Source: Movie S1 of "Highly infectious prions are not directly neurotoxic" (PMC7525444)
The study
The authors apply brain homogenates from prion-infected or uninfected mice, or purified prions, to primary mouse neurons. They follow the cells by live imaging and measure neuronal morphology, to test which preparations affect neurons.

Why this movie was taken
It is the infected-homogenate condition; a separate movie shows uninfected wild-type brain at the same dilution as its control. Cells are cortico-hippocampal neurons from embryonic day 17 FVB mice, 10 days in culture. Brain homogenate from clinically sick mice infected with the RML prion strain (brain concentration 10^-4, 10^4.2 infectious units/ml) was added after 20 hours of baseline recording, so at about 20 h if the printed clock starts with the baseline. Single panel, phase contrast, no fluorescent marker; IncuCyte S3, 20x objective, same well position, one image every 4 h. Printed clock runs from 0d 0h to 3d 20h. Scale bar 100 µm.

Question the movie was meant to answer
Do the neurites and cell bodies of the culture change after the infected homogenate is added, compared with baseline, and if so how and when?

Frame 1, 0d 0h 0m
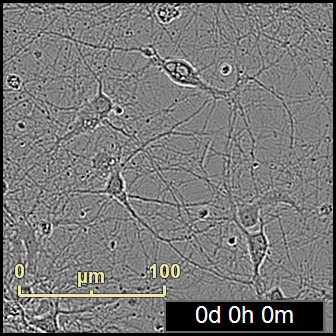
These cortico-hippocampal neurons, 10 days out of the embryo, have already built a network: a few cell bodies, each sending out tapering processes that are probably dendrites, over a dense mat of finer neurites that probably includes many axons. Microtubules and neurofilaments hold such processes straight and carry motor-driven cargo from the soma, while actin and adhesions anchor them, so a neurite stays smooth and continuous only while its cytoskeleton, transport and energy supply hold. In other work, failing neurites bead, retract or fragment, often before the soma dies.

The experiment asks whether prion-infected brain homogenate disturbs that upkeep. Neurons carry the normal prion protein, PrP^C, on their surface, where it can bind misfolded prions and be converted; damage could come from that, or from other material in the homogenate.

If the clock starts with the baseline, nothing has been added yet. The neurons look established: a multipolar cell extends several long, unbroken processes, a spindle-shaped cell spans the upper network, and a pair of adjoining somata sits toward the lower right. Scattered granular clumps and small round bodies are probably remnants of cells lost during plating and culture, so some debris predates treatment. Phase contrast alone cannot separate axons from dendrites, or exclude a few glia.

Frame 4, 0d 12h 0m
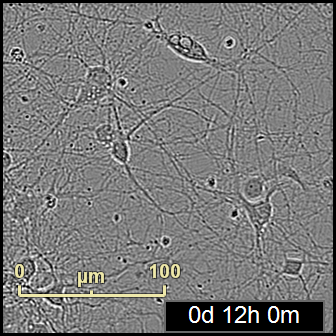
The network is remodelling itself during baseline, before homogenate is due, so losing a neurite or moving a soma is not by itself a treatment effect. The multipolar neuron changes most: its long rightward process and the far part of its branched lower process are traceable through 8 h but no longer clear at 12 h, while a stout process, already present by 4 h, links it with the neuron above. Retraction is likely, though thinning or a slight focus change could also hide them.

Measured against nearby debris, because the field itself shifts, the small neuron below the adjoining pair moves about 10 µm. In the pair, the lower cell broadens and sends a branch around its neighbour. Actin and microtubule turnover, with tension along neurites, probably drives these changes.

The spindle-shaped cell's two large, clear, vacuole-like compartments persist with little change in size, while smaller ones beneath them rearrange; they could be swollen endosomes or lysosomes. Vacuoles here therefore predate exposure. Most of the fine neurite mat remains continuous, without widespread beading or fragmentation.

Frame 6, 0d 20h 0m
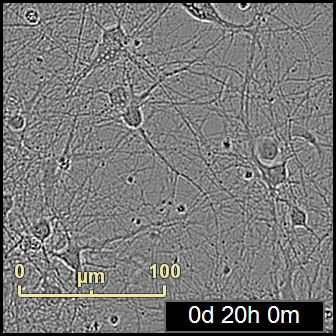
The network is still remodelling at the end of baseline, and this is the last reference point, since homogenate is due at about now; even if it has just been added, there has been little time for a response. The multipolar neuron's lower process, foreshortened at 12 h, is by 20 h a straight, taut shaft with a side branch, and a fine rightward process is traceable again. That weakens my earlier reading of retraction: regrowth or a change of focus fits as well.

Measured against nearby debris, the small neuron moves another 10 µm or so toward the adjoining pair, while a process stretches out on its far side. Tension along a neurite linking it to the pair, visible at 16 h, could be pulling it.

The upper neuron's granules now line up into a process, and its link to the multipolar cell looks thinner and more uneven. The fine mat remains largely continuous, without widespread fragmentation.

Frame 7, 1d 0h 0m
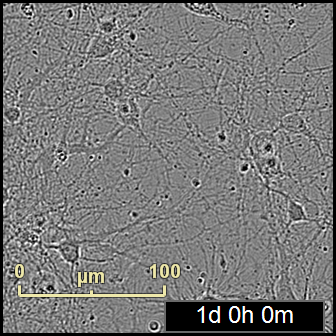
Several neurons deteriorate abruptly in this interval, the first expected to follow homogenate addition, and far more than during baseline. The multipolar neuron loses its smooth soma outline and becomes granular around a small dark spot, possibly a condensing nucleus; its long lower process fades to a thin, uneven remnant. The upper neuron and the adjoining pair also lose their crisp outlines and gain similar dark spots, and many neurites among them look beaded or broken, consistent with a failing cytoskeleton and membrane.

Damage is selective: the small neuron below the pair and the lower-left neuron keep sharp somata and continuous processes, so defocus alone is unlikely.

Four hours is fast for toxicity requiring extensive prion replication. An acute signal, perhaps through PrP^C or calcium overload, is possible. In the control given uninfected brain at the same dilution, the large multipolar neuron keeps its smooth soma and continuous neurites over this interval, so handling or ordinary brain material is an unlikely cause; which component of infected brain acts is not shown here. Compact round debris has not yet multiplied across the field, so loss of cell and neurite integrity comes before the spread of fragments.

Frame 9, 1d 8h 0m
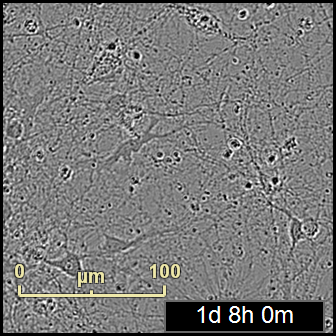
The damage spreads along the network, and neurites fail before some somata do. By 1d 4h the multipolar neuron is a granular cluster, and by 1d 8h only a smaller remnant remains. The adjoining pair has shrunk to compact dark bodies, consistent with condensed dying cells. The upper neuron collapses more slowly into a vacuolated, granular mass, and the spindle-shaped cell now has a beaded process. Much of the fine mat turns from continuous lines into dots and compact debris rises by about three quarters, as expected if microtubules break down and membranes bead; debris in the uninfected-brain control does not rise.

The two cells I called spared still hold. The lower-left neuron keeps an angular soma with a clear nucleus; its rightward neurites are not clear at 1d 8h, but the scale label then covers their origin, so loss is not established. The small cell narrows but stays sharp-edged and linked toward the pair, while a smooth round body beside it swells and turns granular, possibly a neighbouring cell dying.

Flat, smooth cells or processes shift position near the multipolar remnant and beside the lower-left neuron. They are possibly glia, which would suggest neurons are hit preferentially.

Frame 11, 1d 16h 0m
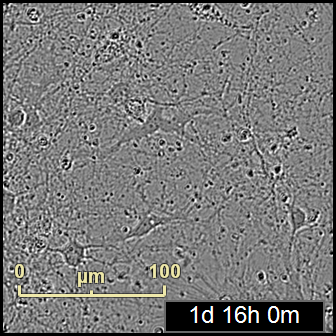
The culture is separating into dying neurons and survivors that still move and remodel. The upper neuron's granular mass loosens into dispersed fragments, the adjoining pair stays condensed, and the spindle-shaped cell's process remains beaded. Much of the fine mat is still dotted and compact debris increases by about half, mostly by 1d 12h, as expected once axonal cytoskeleton has broken down.

Beside the multipolar remnant, a smooth flat cell spreads out by 1d 16h, and the one near the lower-left neuron shortens into a spindle and advances roughly 20 to 25 µm. Such motility fits glia better than established neurons, supporting selective neuronal damage, though identity is unproven without a marker.

Between 1d 12h and 1d 16h, the small cell below the pair loses its clear link to it, while processes extend downward and around the now-collapsed granular body. This could be debris engulfment, making that cell's neuronal identity uncertain. The lower-left neuron again shows rightward processes now that the scale label has moved off their origin, so their disappearance at 1d 8h was not permanent neurite loss.

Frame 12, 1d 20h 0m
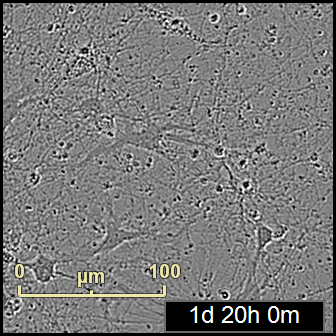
The collapse has slowed: cells already failing are now remnants, while survivors keep reshaping around them. After allowing for the field shift, the upper neuron's granular mass, the beaded spindle-shaped cell and the adjoining pair's condensed bodies hold their places without regaining smooth outlines. Much of the fine mat stays dotted, though some thin lines persist, so neurite loss is incomplete.

The flat cell beside the multipolar remnant extends fine, straight processes toward the pair. The migrating spindle near the lower-left neuron stops advancing and spreads, its new edge reaching a debris clump. Actin-driven protrusion probably powers both changes, and it fits reactive or debris-clearing glia, still unproven without a marker.

The small cell draws into a compact triangle and still holds the granular body between its processes; contact is visible, engulfment is not. The lower-left neuron keeps a well-defined, seemingly broader soma and short rightward processes, so survival a day after the expected addition may include at least one neuron.

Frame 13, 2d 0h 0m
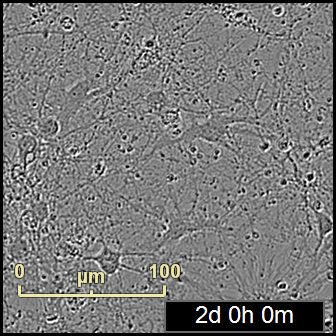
Surviving cells keep reshaping while the dead ones stay fixed. The whole field shifts by about 45 µm, so most apparent travel is not migration; relative to one another, the upper neuron's granular mass, the beaded spindle-shaped cell and the pair's condensed bodies hold their places without recovering.

The lower-left neuron remains the best case for neuronal survival: its soma stays defined, and two smooth rightward processes are now easier to trace. Regrowth is possible, though a slight focus difference and the scale label prevent a firm length comparison. Beside it, the migrating flat cell loses its sharp edge and stays low and spread. Near the multipolar remnant, the other flat cell's straight processes give way to an arched margin ending near a dark body, probably actin-driven lamellar spreading.

The small cell's downward process sharpens, but its granular body has left the field, so engulfment can no longer be followed. Between these survivors, radiating striations become clearer, perhaps stress fibres in a flat glial cell or remaining neurites. Granular debris in the newly exposed strip has no earlier reference here.

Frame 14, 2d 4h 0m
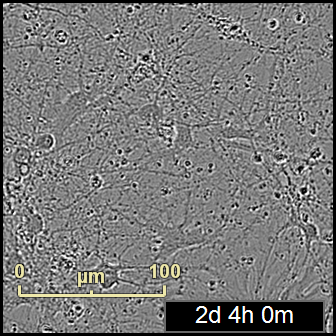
The survivors, probably mostly glia, are reorganising among neurons that do not recover. After allowing for a field shift of about 10 µm, the upper neuron's granular mass, the beaded spindle-shaped cell and the pair's condensed bodies stay put.

The small cell shifts roughly 8 µm sideways against the pair's remains and loses its triangular shape. A smooth arched margin now meets its side, above the radiating striations; it could be the small cell's own advancing edge or the border of a spread flat cell beneath, in which case the striations are more likely stress fibres or ridges than leftover neurites. Near the multipolar remnant, the other flat cell's arch narrows into a straight, tapered process, while the one by the lower-left neuron regains a long, sharp edge. Such reversals suggest repeated actin protrusion and retraction.

The lower-left neuron keeps its two smooth rightward processes, and a fine oblique neurite becomes visible beside them. Thin lines are also clearer across the upper mat, so better focus may explain both; network regrowth is not established.

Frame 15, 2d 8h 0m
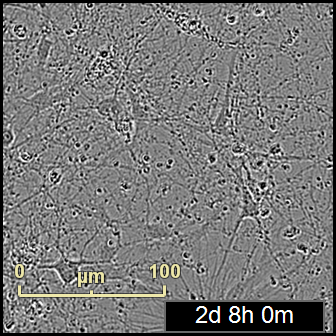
The surviving cells are still motile, and the small cell beside the pair's remains probably moves rather than dies. After allowing for a field shift of about 28 µm, it is gone from its former place, but a dim, smooth-edged triangular body now sits about 17 µm away, directly above the arched margin. If this is the same cell, the arch is the membrane between its two downward processes, and its soma has followed its leading edge toward the pair's remains, as actomyosin-driven migration would produce. The upper neuron's granular mass and the beaded spindle-shaped cell stay put without recovering.

Near the multipolar remnant, the flat cell's tapered profile is gone, and a long, smooth strip stands out steeply across its old axis. A fainter band was already there at 2d 4h beside the tapered profile, so this is probably another flat cell or process rather than one cell that has moved. The flat cell by the lower-left neuron again trades its sharp edge for a low, spread margin.

Striations now clearly fan out below the arch, fitting actin bundles or ridges in a large flat cell. The lower-left neuron keeps its angular soma and smooth rightward processes.

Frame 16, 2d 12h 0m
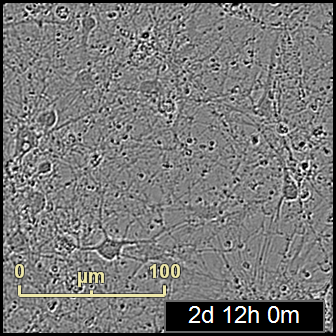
Some cells still hold or rebuild their shape about 40 h after the expected addition. Allowing for a field shift of about 31 µm, the cell above the arch contracts in place into a compact, sharp-edged body with a rounded, nucleus-like interior beside the pair's remains. One side of the arch persists as its short tapered process below, which supports reading the arch as this cell's own edge. It is probably the small cell that left its place beside the remains 4 h earlier, now a motile survivor and more likely glial than neuronal. The striations persist beneath it.

Near the multipolar remnant, the long, smooth strip stays in place, consistent with a spread cell or process that has settled.

The lower-left neuron keeps a smooth soma and a rightward process that forks into finer branches. Faint traces of these existed before, and the scale label now covers less, so regrowth is unproven. The upper neuron's granular mass shows no recovery.

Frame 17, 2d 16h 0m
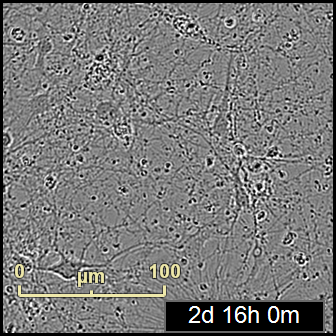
Surviving cells keep changing shape while failed neurons show no repair. Allowing for a field shift of about 35 µm, the compact cell beside the pair's remains is no longer a rounded body. A narrow, elongated profile now runs up along the left edge of the remains, with a thin process trailing below, so the cell has probably stretched and moved upward among the beaded strands; its soma is too obscured to be certain, and death is not excluded. A straight, smooth process runs sideways from the remains. Much of it was already traceable at 2d 8h and lay outside the field at 2d 12h, so it is not a new outgrowth.

Striations persist below, and a smooth oval about 10 µm wide appears above them, possibly the nucleus of a large flat cell, probably glial.

The lower-left neuron keeps its upward and rightward processes. One branch now follows a smooth, sharp arch, perhaps reinforced by a flat cell's margin, so neurite growth is unproven. The spindle-shaped cell, back in fuller view, is still granular with a beaded process.

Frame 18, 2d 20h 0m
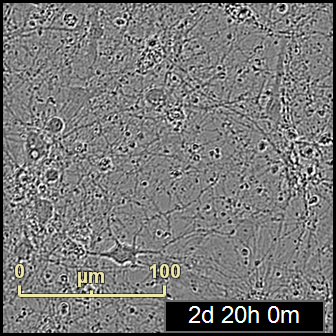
A neuron can keep its multipolar form about 48 h after the expected addition, which strengthens the case for selective damage. A field shift of about 37 µm brings the lower-left neuron clear of the scale label: its angular soma is intact, with a smooth leftward process, thin upward neurites and the forked rightward one. Much the same outline was visible at 2d 12h, so this neuron is maintaining its form, which needs a working cytoskeleton and transport, rather than growing.

The arch followed by its branch has lost its sharp edge while the branch stays, favouring a neurite once outlined by a flat cell's margin. Striations fan more widely beyond it, and the nucleus-like oval is no longer distinct, as a spreading glial cell could produce.

Straight, smooth lines from the upper neuron's granular mass toward the pair's remains become easier to follow; parts of them were already traceable at 2d 16h. They are possibly glial processes aligning along the old neurite track, though focus may have revealed them. The mass and the spindle-shaped cell do not recover. Swollen, vacuole-like bodies beyond the lower-left neuron mostly lie outside the previous frame's field, so their timing is unknown.

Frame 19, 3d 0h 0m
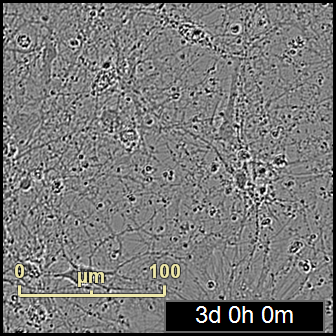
The failed neurons stay failed, about 52 h after the expected addition, while a motile survivor comes back into view among them. Allowing for a field shift of about 34 µm, the upper neuron's mass stays granular, and the spindle-shaped cell, now fully in view, keeps its vacuolated soma and beaded process. At the edge of the pair's remains a smooth, dark oval of about 8 by 12 µm appears, with a thin process pointing toward the upper mass; it is probably the soma of the small cell that had been obscured there. A dotted strand descends from the remains and continues as thinner beaded lines among the striations, as expected if broken neurites still adhere to a glial sheet without being cleared.

The straight lines from the upper mass to the pair's remains persist, making a passing focus effect less likely, though glial processes and surviving neurites remain indistinguishable.

Below the upper mass, the multipolar neuron's own remnant keeps its place, angular and bright-centred, a swollen or vacuolated corpse rather than a new cell. Toward the left, a dark round body has probably moved about 16 µm, as a motile cell would. The lower-left neuron keeps its smooth upward and forked rightward neurites, although the scale label partly hides its soma.

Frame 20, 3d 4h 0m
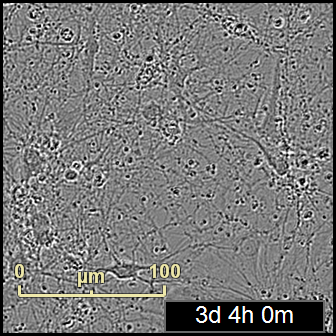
A surviving cell is beginning to travel among the neuronal remains about 56 h after the expected addition, while the last clear neuron holds. Allowing for a field shift of about 30 µm, the line between the upper mass and the pair's remains becomes a thicker, smooth process that ends at the dark oval soma beside the remains. The soma moves about 5 µm along it. Such thickening fits the leading process of a motile cell, probably glial and probably the small cell, better than an old neurite. A nucleus-like oval reappears beside the striations, supporting a spread flat cell there.

The lower-left neuron keeps its soma and rightward neurite. Its upward neurite is straighter and uneven, and its thinner vertical branch is hard to trace, but contrast is harsher here and the scale label has moved, so decline is not shown.

Toward the left, the dark round body gains a bright rim and stays near its last position, beside a small granule that was already there. Since it had moved in the previous interval, it is more likely a motile cell pausing than one dying or dividing. The upper mass and spindle-shaped cell show no recovery.

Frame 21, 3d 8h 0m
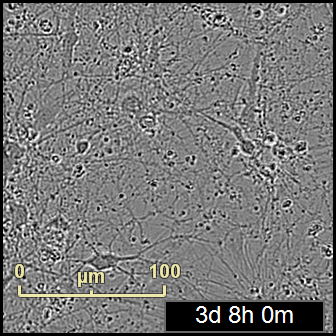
Cell migration is the clearest change about 60 h after the expected addition. Allowing for a field shift of about 16 µm, the rounded soma near the pair's remains moves about 12 µm along its thick process toward the upper mass, clear of the debris, as a cell pulling itself forward behind a leading process would.

Toward the left, the bright-rimmed body is gone from beside the small granule, which stays, and a smooth, teardrop-shaped cell appears roughly 28 µm away. If they are the same cell, it was migrating, possibly as microglia do, rather than dying; another cell moving in is possible.

The lower-left neuron keeps its angular soma and stout, smooth rightward neurite, and the thin vertical branch is traceable again. Its upward neurite shows only as a short, uneven stub with separate dots beyond it. Local beading would look like this, but so would a fine process slipping out of focus, so one frame does not show that it has broken. The upper mass and spindle-shaped cell show no recovery.

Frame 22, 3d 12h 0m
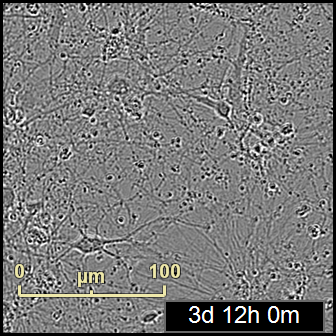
The contrast between motile survivors and fixed neuronal remains sharpens about 64 h after the expected addition. Allowing for a field shift of about 15 µm, the soma near the pair's remains advances another 14 µm or so toward the upper mass, along its tapering process. It now shows a bright-rimmed soma with a nucleus-like centre, as expected if actomyosin and microtubules pull a cell body behind a leading process; it is probably glial, and probably the small cell that once lay on the far side of the pair. Beyond it, a smooth flat strip keeps its straight margins, consistent with a spread lamella.

The teardrop-shaped cell leaves its place, and a small angular body appears roughly 16 µm away. If this is the same cell, migration again fits better than death.

The lower-left neuron keeps a well-defined soma and stout rightward neurite, and its lower branch is clearer. A thin line rises along the path of its upward neurite, so that neurite was probably out of focus at 3d 8h rather than broken. The upper mass shows no recovery.

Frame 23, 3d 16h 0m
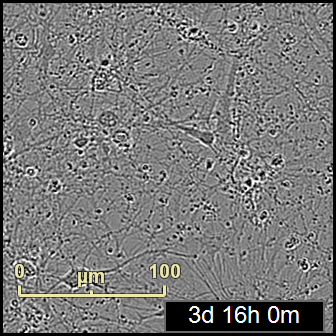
The survivors change less over this interval, about 68 h after the expected addition, and the failed neurons still show no repair. Allowing for a field shift of about 24 µm, the motile cell near the pair's remains has nearly stopped, moving only about 3 µm after its 15 µm advance. Its soma loses the bright rim and becomes a slimmer, darker wedge, as expected if a cell that has pulled itself forward settles back onto its substrate; it is probably glial.

Straight, sharp margins now frame part of the upper neuron's granular mass. A flat cell may be spreading against these remains, possibly to clear them, but uptake is not visible. The spindle-shaped cell, back in view, stays granular with a beaded process.

The lower-left neuron keeps its smooth, forked rightward neurite, although the scale label hides much of its soma. Near that neurite's tip the striations sharpen into parallel lines, consistent with tensioned actin bundles, though focus could contribute.

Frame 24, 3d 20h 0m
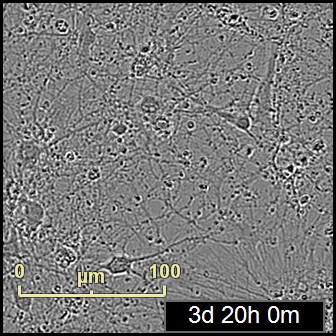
The culture ends as failed neurons among surviving, still-adjusting cells, about 72 h after the expected addition. Allowing for a field shift of about 30 µm, the upper neuron's mass and the spindle-shaped cell remain granular, with no visible repair.

The lower-left neuron, clear of the scale label again, keeps its angular soma and stout proximal neurite. Farther out, that neurite looks more uneven and dotted than 4 h ago, possibly early distal beading, but one frame cannot separate that from focus. The motile cell near the pair's remains moves only about 3 µm, and its soma regains a rounded, nucleus-like centre, so its earlier settling was not lasting.

The sharp margins around the upper mass fade, weakening my suggestion of a flat cell spreading to clear it. The sharpened parallel striations also soften, so focus may explain both.

Overall, neuronal damage begins abruptly at about 1d and persists, unevenly across cells. In the uninfected-brain control, multipolar neurons and their neurites are still present at this time, so the damage goes with infected brain. It does not follow that infectious prions alone cause it: neurons given purified prions at higher titre, in medium or in wild-type brain, also keep their network.

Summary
These cultured neurons keep their neurites through continuous cytoskeletal upkeep, membrane maintenance and motor-driven transport from the soma. From 0 to 20 h the network remodels, with neurites shifting and one small cell moving, but most fine neurites stay continuous. By 1d 0h, the first interval after homogenate was expected, several somata turn granular and neighbouring neurites look beaded or broken. By 1d 8h the multipolar neuron is a remnant, the adjoining pair has condensed and much of the fine mat is dotted; compact debris then accumulates to roughly three times baseline by about 2d, consistent with cytoskeletal breakdown and fragmentation. From 1d 16h to 3d 20h these cells show no repair, and their debris largely stays in place. Flat, spindle-shaped and small compact cells, probably glia, keep spreading, retracting and migrating among them. At least one cell, probably a neuron, keeps its angular soma and a stout neurite to the end; its finer neurites come and go with focus, so decline is not established. Damage is therefore abrupt, lasting and uneven across cells.

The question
Yes: both neurites and cell bodies change compared with baseline. Neurites bead, break or disappear, while somata become granular, shrink or disperse. The change first appears between 20 h and 1d 0h, spreads through 1d 8h and persists to 3d 20h. The 0 h to 20 h frames show the baseline, 1d 0h and 1d 8h the onset and spread, and 1d 16h onward the lack of recovery. The movie answers whether, how and when clearly for this field, within 4 h sampling and assuming the clock starts with baseline. Alone it cannot give the cause. In the companion control, uninfected brain at the same dilution leaves multipolar neurons and neurites in place to 3d 20h and debris does not rise, so handling and ordinary brain material are unlikely explanations. Purified prions at a higher titre, in medium or in wild-type brain, also leave the network standing. The damage thus goes with infected brain but is not explained by infectious prions alone, in line with published work finding infected brain toxic and highly purified prions not (PMC9184462). Each condition is one field here.

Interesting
1. Some cells stay motile among dead neurons. The small cell below the adjoining pair, at first taken for a neuron, can probably be followed past the pair's remains until, by 3d 12h, it travels behind a leading process, ending about 90 µm from its 20 h position. Glia may resist the insult, perhaps because it acts through neuronal PrP^C, which infected homogenate needs to shrink dendritic spines in other cultures (PMC4881977). Motility is certain; cell continuity and identity are only probable. Live glial and neuronal reporters, on normal and PrP^C-lacking neurons, would test this.

2. The lower-left cell outlives its neighbours by about two and a half days. It could be a resistant neuronal subtype, have low surface PrP^C or weak synaptic input, or be supported by glia. Survival is clear, neuronal identity likely. Staining it afterwards for MAP2, PrP^C and subtype markers, across many fields, would show whether survivors share a feature.

3. Granular remains and dotted neurites persist for more than two days beside motile cells. Clearance may be poor because phagocytes are few or impaired. Persistence is clear, the reason a guess. Adding microglia, with a pH-sensitive dye on the debris, would measure uptake.

